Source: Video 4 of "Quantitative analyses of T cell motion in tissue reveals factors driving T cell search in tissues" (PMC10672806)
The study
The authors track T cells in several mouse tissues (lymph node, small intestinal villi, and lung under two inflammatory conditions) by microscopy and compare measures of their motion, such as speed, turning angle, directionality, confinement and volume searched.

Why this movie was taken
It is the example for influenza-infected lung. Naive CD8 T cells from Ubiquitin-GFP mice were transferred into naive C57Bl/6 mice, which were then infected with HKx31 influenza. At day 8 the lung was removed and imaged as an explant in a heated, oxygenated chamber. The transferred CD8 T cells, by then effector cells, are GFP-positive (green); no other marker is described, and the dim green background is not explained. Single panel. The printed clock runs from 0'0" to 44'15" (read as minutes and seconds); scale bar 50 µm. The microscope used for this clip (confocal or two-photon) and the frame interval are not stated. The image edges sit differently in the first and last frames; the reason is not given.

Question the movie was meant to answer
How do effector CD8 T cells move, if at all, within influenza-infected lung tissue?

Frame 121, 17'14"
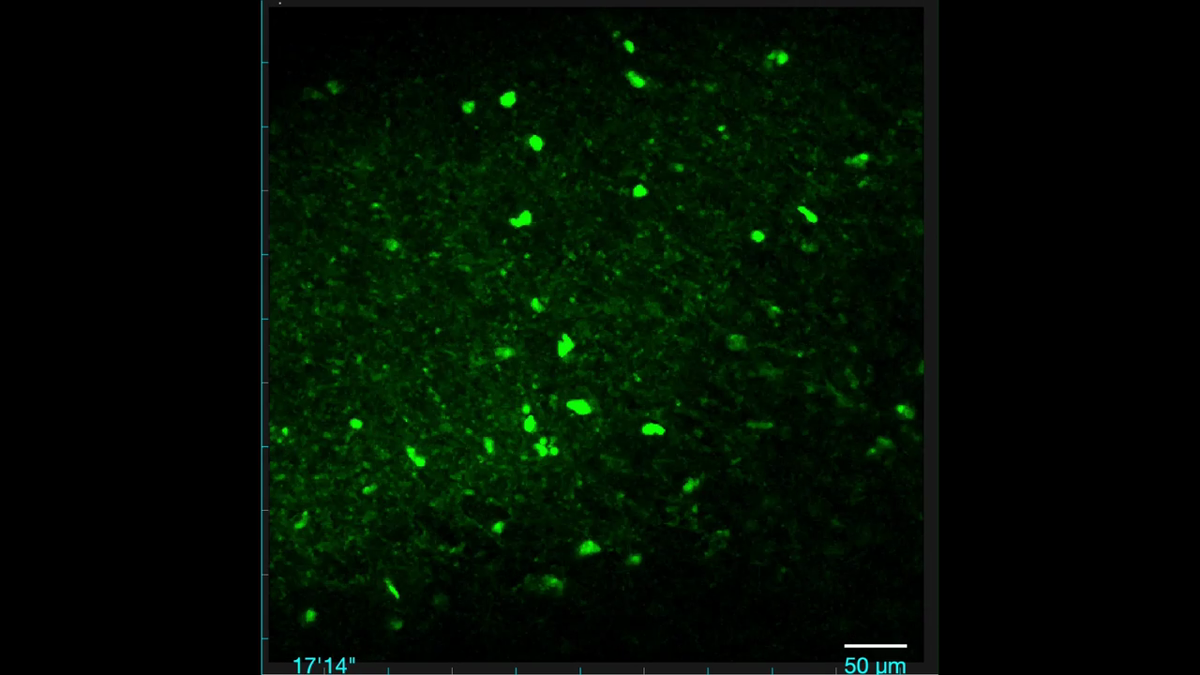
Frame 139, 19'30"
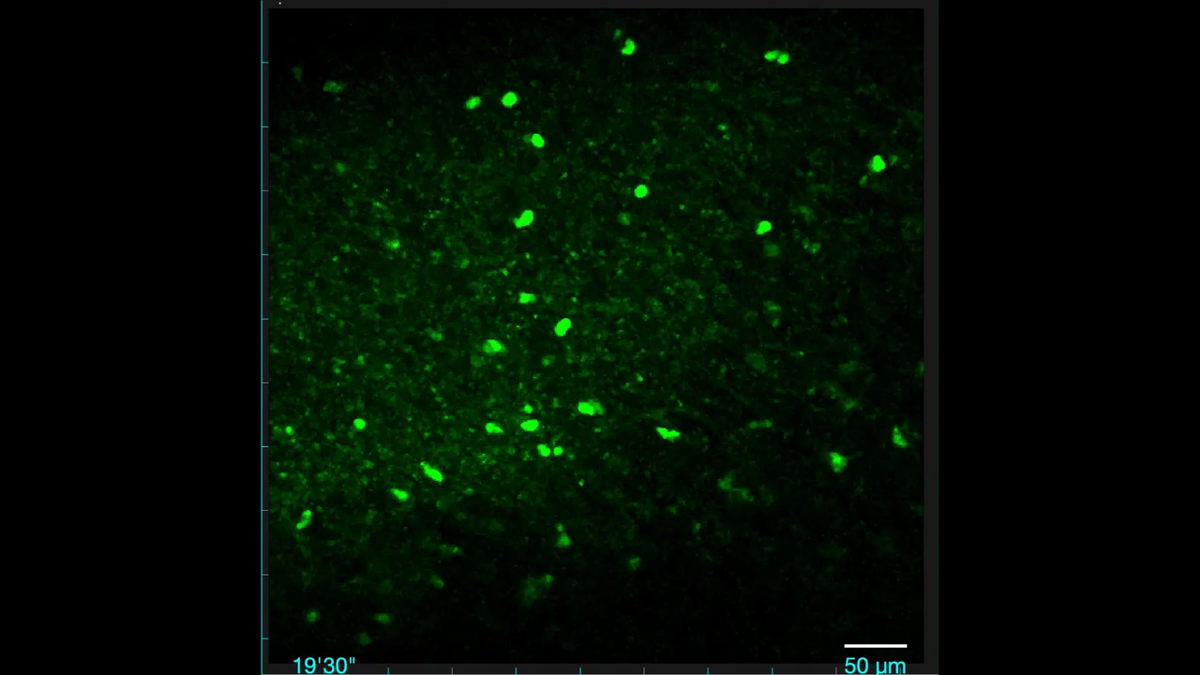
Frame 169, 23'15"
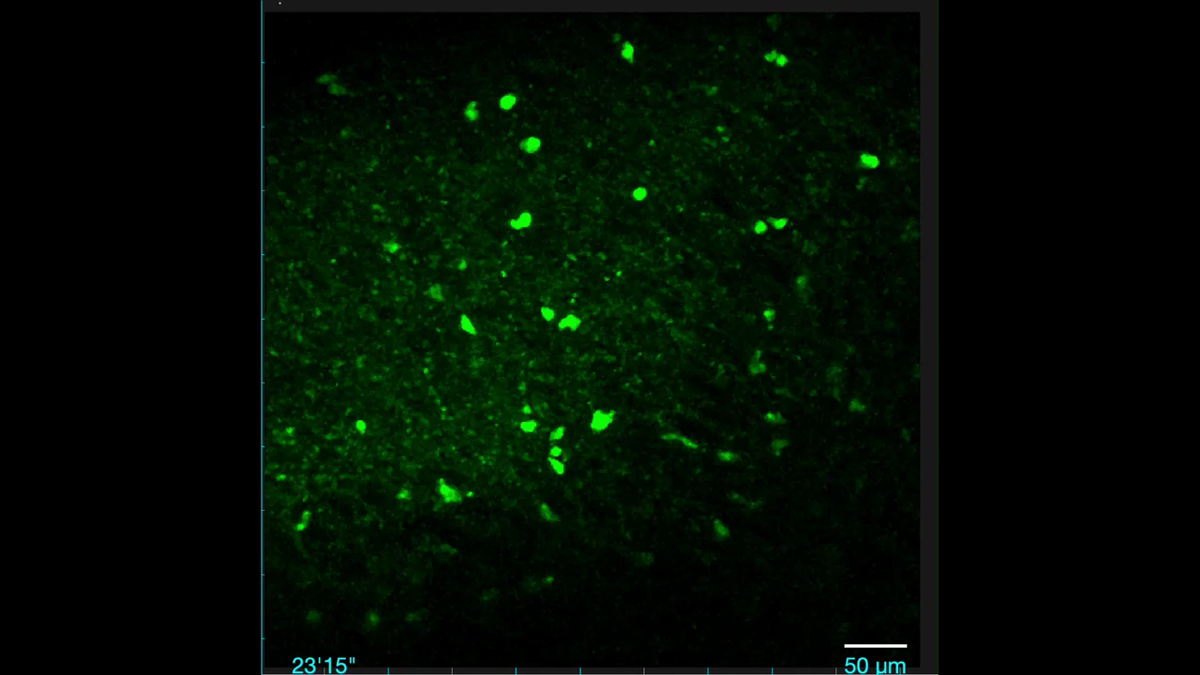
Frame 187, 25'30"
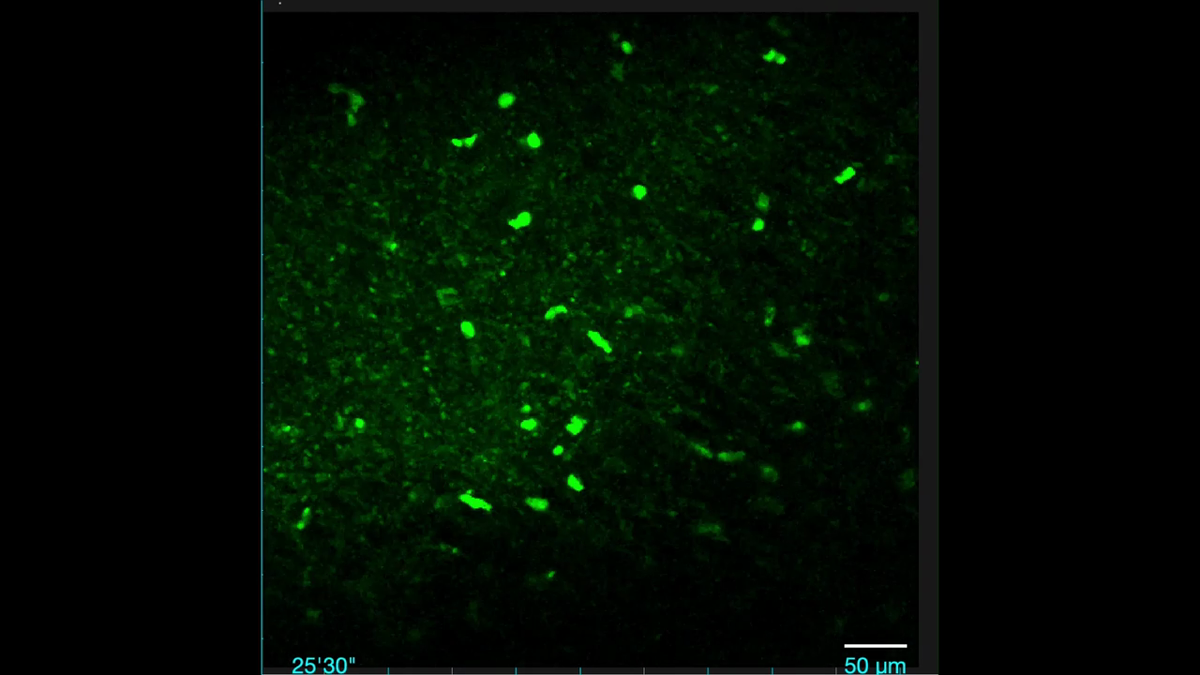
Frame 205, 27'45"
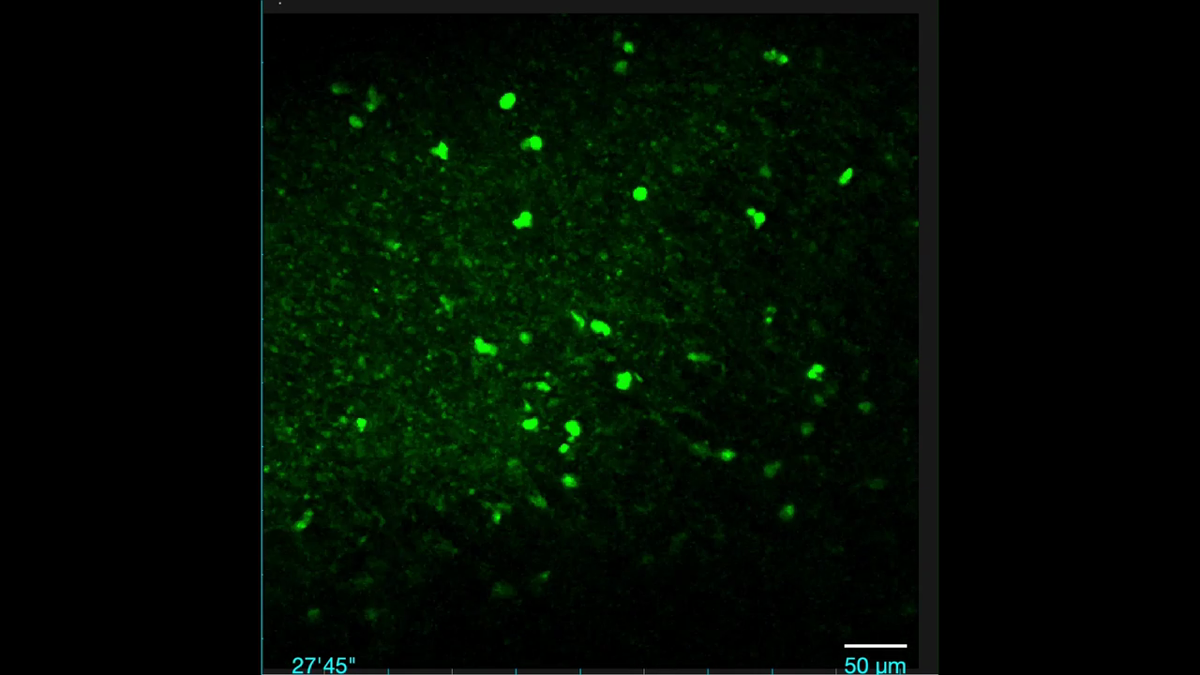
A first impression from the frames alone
A narrow corridor is used outward and then back toward the same resting place. A broad cell holds position for about 17 minutes, then from 18'45" stretches and creeps obliquely away as a thin rod. Thin, dim bodies lie farther along the same line until about 33'0". From 34'30" a thin body occupies the near part of the line and shifts back, and by 42'0" a bright compact cell sits close to the original resting place. The notes mention one thinning cell but not the shared line or reversal. Inference: the path may be a capillary, lymphatic or interstitial gap that forces a rod shape, and the cell may have returned to an earlier site. A second cell may instead have used the path.

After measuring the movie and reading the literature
T cell goes out and back one line
In flu-infected mouse lung, one killer T cell rested for about 17 minutes, slid about 46 micrometres as a thin rod along a faint line in the tissue, paused beside a second cell, and slid back along almost the same line to within about one cell width of where it started.

Untested first: this is one cell in one flattened movie with no vessel or collagen marker. Neither the nature of the corridor nor the cause of the turn can be tested here.

Effector CD8 T cells in inflamed lung are known to go back and forth. The question was whether one cell in this flu-lung movie used one line outward and then back. It did, 1 cell and 1 round trip. It stayed put until 16'30", then from 18'00" drew out into a rod and moved 46 µm toward the lower right by 25'30". It held there for about 5 minutes, then came back 51 µm by 38'15". The return lay within 1.3 µm RMS of the outward line over most of its length, drifting 3-4.5 µm off at the end. It finished 9 µm from its first site, so 'the same resting place' holds only to about one cell width.

The first reader could not tell one cell from two. A second cell, B, sits farther along the line but is visible together with A from 22'30" to 36'00", and a third cell passing nearby stays separate. A body is found on the line in every frame. Against this, the cell is very dim at 33'00" and then steps about 16 µm in one interval, so a swap in depth is not excluded.

There is a candidate corridor: a dark lens-shaped void whose lower bright edge runs under the path before the cell arrives and after it leaves. The support is mixed. Chance placements match the edge in 1.5% to 7% of trials, and no edge is seen before 12'00". The rod axis is within 20° of the line in 20 of 22 elongated frames, against 36% of 427 elongated bodies elsewhere. But cells elsewhere also point along their own steps (median 12°), so the axis is weak evidence for a channel.

Why it turned is open. A's tip stayed 1.6-9 µm from B for about 7 minutes and then withdrew while B stayed. That is one event, and in the LPS lung movie a cell shuttles along one bent line with no obvious blocker.

The behaviour is of a known kind. The source paper plots the large-angle peak. Mrass 2017 shows back-and-forth movement, vessel guidance and shared paths in LPS lung, and a 2013 study shows crawling along collagen in flu lung. What is left as new is a single clear out-and-back trip in influenza lung. 3D tracks with a vessel and collagen stain would settle the rest.

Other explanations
1) Two cells swap in depth. For: dim spells at 28'30" and 33'00"-33'45", and the 16 µm step there. Against: a body on the line in every frame; B and the third cell are separately visible. About 10%.

2) Drift or registration. Against: wall shift <=1.4 px; fixed cells wander a few µm, not 46 µm out and back. <2%.

3) Reversal with no physical corridor. For: the edge test is only 1.5-7%; axis alignment with own motion is general; automated tracks show other 12-20 µm retraces with 2-5 µm accuracy, some of which may be linking errors. Against: 1.3 µm return accuracy over about 45 µm; visible edge. About 25%.

4) Turned back because B blocked the line. For: A's right tip stayed 1.6-9 µm from B in the measurable frames from 24'45" to 32'15", then withdrew while B stayed until about 36'. Against: 1 of 1 event with no control rate, depth unknown, and the Video 3 cell turns repeatedly with no obvious blocker (only viewed). About 25% as the cause.

5) Passive sliding in a capillary by flow. Against: explant, slow, both directions. About 5%.

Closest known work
PMC5647329 (Mrass 2017, opened) is nearest: LPS lung explants; T cells move back and forth for tens of minutes, move along lectin-labelled vessels whether confined or persistent, and distinct T cells follow very similar paths at different times. Same: guidance, reversal, path reuse, lung CD8 effectors. Left as new: influenza lung, and one cell returning on its own line after a rest and a dwell.

PMC3606384 (H1N1 lung two-photon, opened): T cells crawl along collagen fibres, time in contact rising from 51% (day 6) to 82% (day 14). Same: guidance in flu lung. Differs: no out-and-back retrace in the passages read.

PMC5028057 (flu trachea, opened): day 8-10 motility and confinement; no corridor result in the passages read.

PMC10672806 (source, opened): back-and-forth statistics without structure.

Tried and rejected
First automated tracker took 139 noisy detections per frame; discarded, rerun with a higher threshold. There, 2 of 34 tracks with extent >=30 µm retraced >=20 µm, one being this cell with its track added by hand, so this is not a prevalence estimate. Brightness flicker of A follows neither B (rho -0.11) nor a fixed dot (rho -0.30, p 0.19); it follows local background weakly (rho 0.47, p 0.03). Axis alignment dropped as independent proof of a corridor after a check. LN control failed as a control. One memory failure.

